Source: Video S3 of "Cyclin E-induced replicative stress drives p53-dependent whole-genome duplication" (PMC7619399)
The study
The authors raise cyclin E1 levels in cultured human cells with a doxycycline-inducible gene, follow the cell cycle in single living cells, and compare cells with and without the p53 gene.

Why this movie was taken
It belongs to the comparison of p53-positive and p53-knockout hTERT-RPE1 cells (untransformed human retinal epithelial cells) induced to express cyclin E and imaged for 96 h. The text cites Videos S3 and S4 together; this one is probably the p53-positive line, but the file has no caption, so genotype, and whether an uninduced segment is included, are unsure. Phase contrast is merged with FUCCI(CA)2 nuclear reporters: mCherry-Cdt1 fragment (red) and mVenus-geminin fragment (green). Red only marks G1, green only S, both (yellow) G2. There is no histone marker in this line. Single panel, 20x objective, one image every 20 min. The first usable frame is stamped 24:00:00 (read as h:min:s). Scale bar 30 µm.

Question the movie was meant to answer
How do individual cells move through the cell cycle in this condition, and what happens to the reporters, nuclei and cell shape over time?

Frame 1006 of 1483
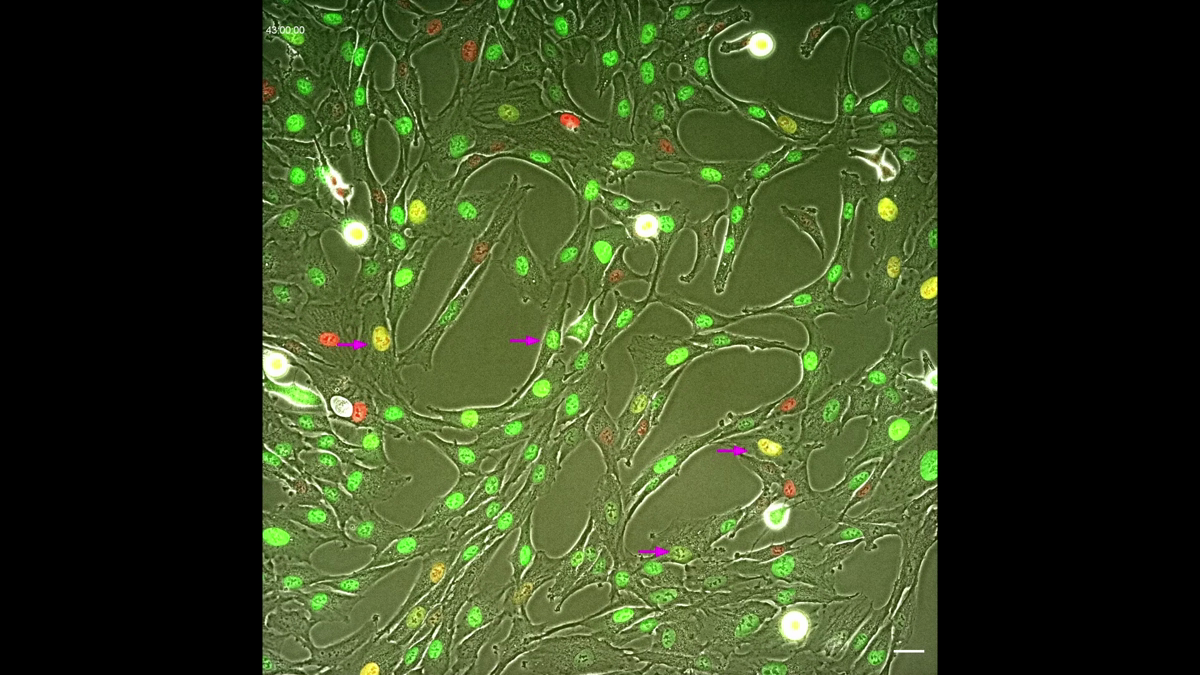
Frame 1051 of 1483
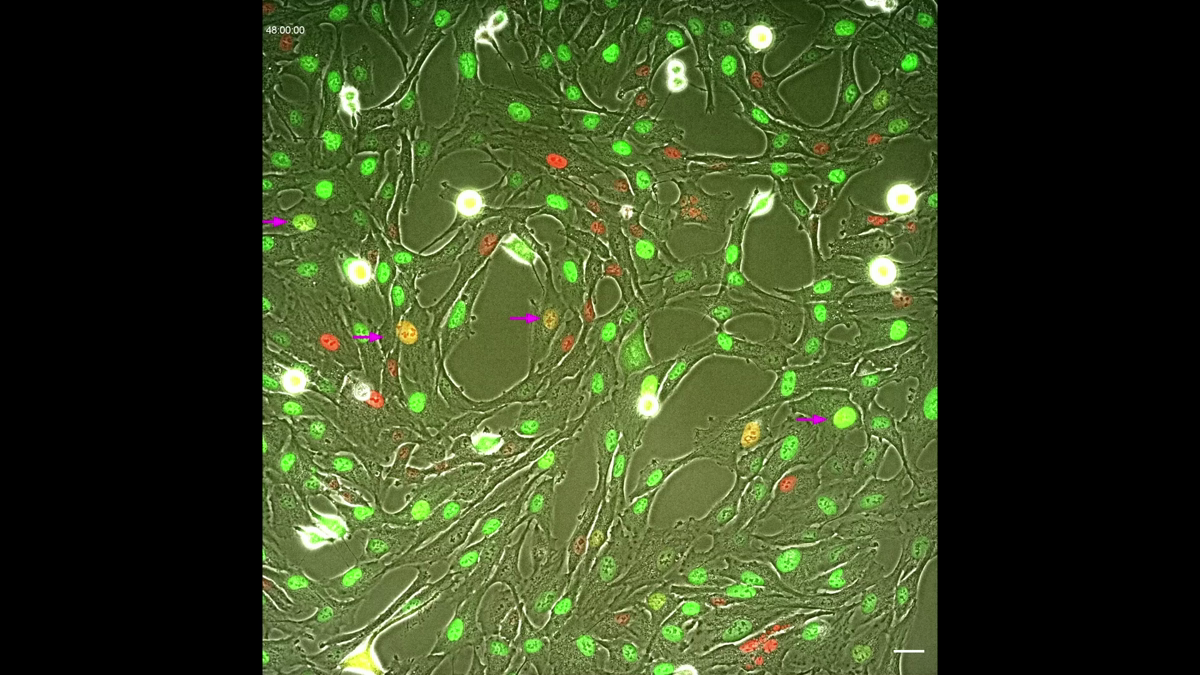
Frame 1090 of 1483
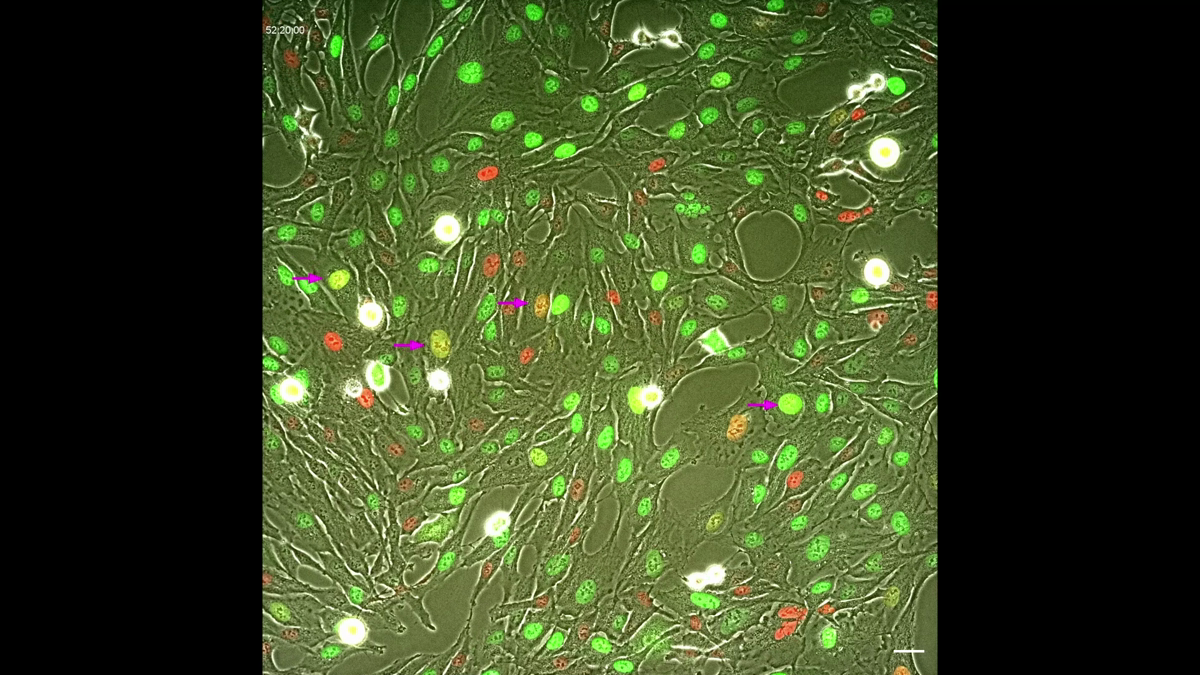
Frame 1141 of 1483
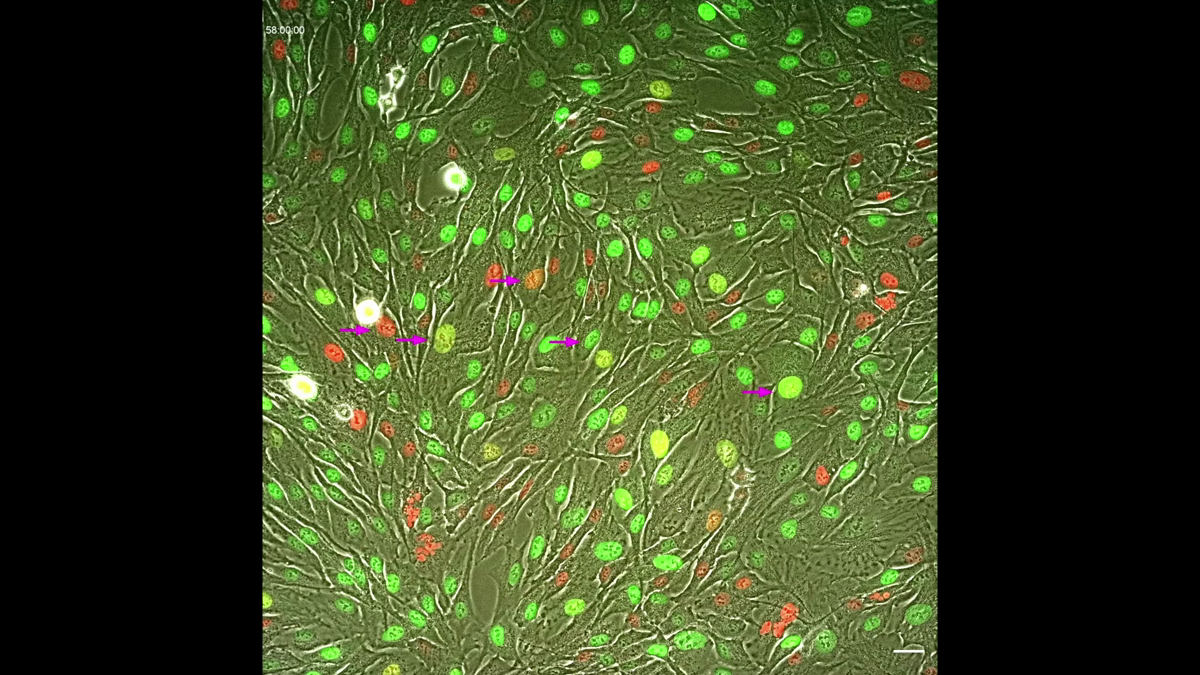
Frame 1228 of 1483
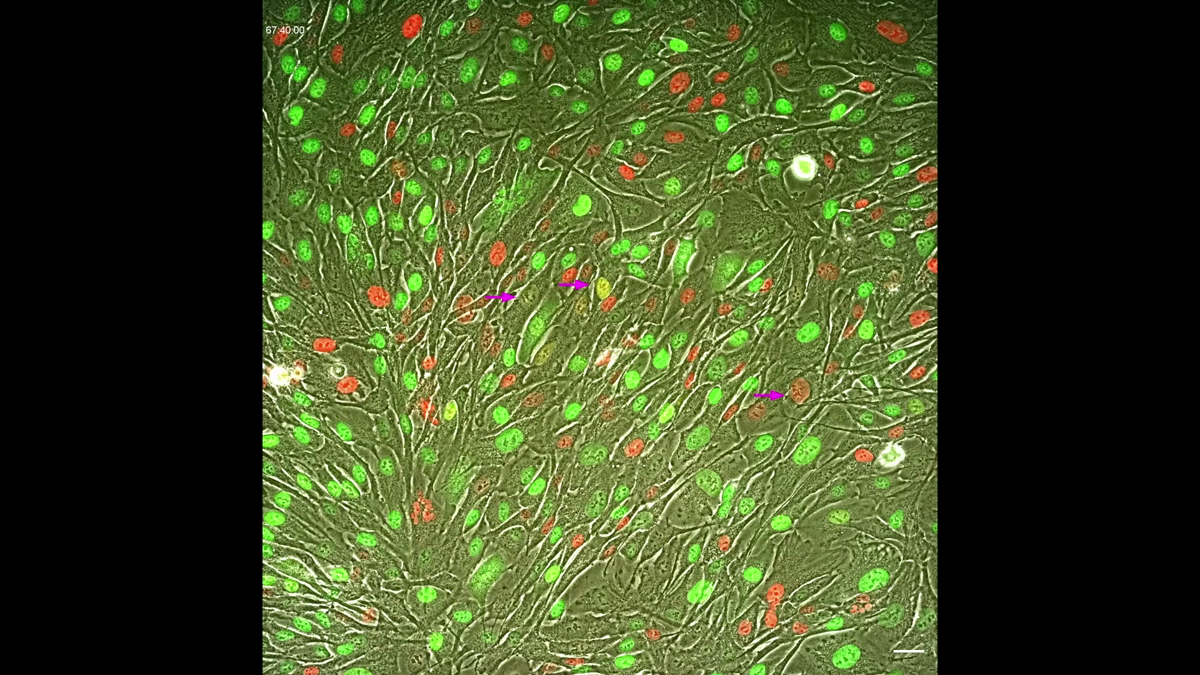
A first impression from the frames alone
Slipped cells start high in Cdt1 and enter apparent S phase within a few hours, almost skipping G1. Seen: the fragmented clusters are intensely Cdt1-positive soon after flattening, whereas normal newborn daughters are small and dim. Two clusters then lose Cdt1 and gain geminin within about 2 to 3 h. Inference: Cdt1 may be carried over from a prolonged G2 or mitosis, and persistent cyclin E-CDK2 may fire origins almost at once after slippage. Prolonged mitosis is known in other work to favour p53-dependent G1 arrest, so rapid re-entry in presumed p53-positive cells is unexpected.

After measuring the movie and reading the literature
Failed-division cells re-enter S phase like normal daughters
In one field of p53-positive cells forced to make cyclin E, 5 of 8 cells that failed to divide after a long mitosis lost their G1 marker 1.3-2.3 hours after flattening, which is no faster than nearby normal daughters, and the other 3 stayed marked as G1 for about 9-28 hours.

No direct S-phase marker, p21 or CDK2 reporter, or slipped cells without cyclin E exist in this movie, so S phase here is apparent and its cause untested. The one decisive test available, comparison with normal daughters in the same field, came out against a slippage-specific shortcut.

After a very long mitosis, p53 is expected to hold a cell in G1. The first reader saw two failed-division cells start with high Cdt1 and turn to S-phase colours within hours. That is right for both. The title card confirms p53-positive cells with doxycycline. Cell A, round for about 10 h, flattened at frame 1033 into bright red micronuclei, lost half its red in 2.0 h, and the same micronuclei then filled with geminin. Cell B took 1.3 h. Geminin refilling argues against rupture in A and P5; it is faint in P6 and P9. Integrated red was about 4-9 times a normal daughter's. Round cells were already yellow, so carry-over is the simplest account (inference).

Of eight failed cells that could be classified, five lost Cdt1 in 1.3-2.3 h, one after about 21 h in mitosis. Three stayed red for about 9-28 h. Nine measured daughters took <1-2.7 h, median 1.5 h, and two more were still red when tracking ended. The failed cells are thus no faster, perhaps slower, and B lost geminin about 2 h before it flattened, so its true G1 is longer. The first reader's refuting condition is met. Some of the eight may not be pure slippage: A and P5 showed lobes and E split in two.

About five p53-knockout cells in Video S4 also lose red, more slowly, over about 2.5-4 h, so the step does not need p53.

The paper reports that cyclin E shortens G1, counts fragmented nuclei in both genotypes, and pictures red fragments after aphidicolin. It does not, in what I could read, time what fragmented cells do next; main Fig 5 was not available. Nearest opened paper: PMC8860095, short and heterogeneous G1 under cyclin E. PMC7463708 reports cyclin E1-driven slippage, and PMC12316910 uses long mitosis as a G1-arrest condition.

What remains is modest: in one field, 5 of 8 failed, p53-positive cells appear to re-enter and 3 do not, with no clear link to time in mitosis. It is a lead, not a result.

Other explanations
1. Slippage-specific G1 skipping. For: short interval in 5 of 8. Against: 9 normal daughters equally fast; 3 of 8 do not enter. About 5%.

2. Envelope rupture releases Cdt1. For: nuclei are fragmented, and one p53-knockout cell leaks red into the cytoplasm before fading (frames 1192-1216). Against: in A and P5 the same bodies later concentrate geminin. Not excluded for P6 and P9, where geminin is faint. About 8% as the main cause.

3. Focus drift or bleaching. Against: phase edges sharp, neighbouring red nuclei and clusters C, E, P10 stay red over overlapping frames. About 1%.

4. Failed or multipolar division rather than slippage. For: lobes in A and P5, two clusters in E. Does not alter the timing result but alters the name. Cannot be decided.

5. Mitotic duration sorts arrested from re-entering cells. Re-entering: about 8-11 h and 21 h; red-staying: C about 11 h, P10 about 8 h, E at least 4.7 h. No separation, n=8; cannot be decided.

6. Death of the stably red clusters. C stays adherent for about 28 h, so arrest is likelier; E and P10 open.

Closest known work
Nearest opened: PMC8860095 (by keyword). Acute cyclin E in untransformed epithelial cells gives extremely short G1, with G1/G0 arrest in others, by live PCNA and CDK reporters. Same: truncated G1 and split fates. Differs: only cells with a visible mitosis scored; slipped cells not singled out in passages read.

PMC7463708 (opened by keyword): cyclin E1 in T-47D lengthens mitosis, increases slippage and polyploidy. Differs: no timing of next S phase in passages read.

PMC12316910 (opened by keyword): RPE1 FUCCI cells held 18 h in mitosis then released serve as the mitotic-timer G1-arrest condition. Differs: no cyclin E.

Not opened, abstract only: PMC4946878, 53BP1-USP28-p53 arrest after prolonged mitosis; PMC554097, questions a tetraploidy checkpoint; PMC4562906, RAS, slippage, multinucleate senescence.

Left as new: only the count and timing in failed-division, p53-positive cells with cyclin E, 5 of 8 in one field.

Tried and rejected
Automated nuclear linking: 169 of 185 red-born induced tracks were lost while red, so it gives direction only. An automatic single-daughter tracker lost most cells and was replaced by hand-tracked positions. Mitotic duration as predictor of fate: no separation in 8 cells. Green traces for B, P6 and C not used because of neighbouring nuclei. Seven literature searches found no report timing S-phase entry in slipped cyclin E cells; abstract-level search cannot show absence.

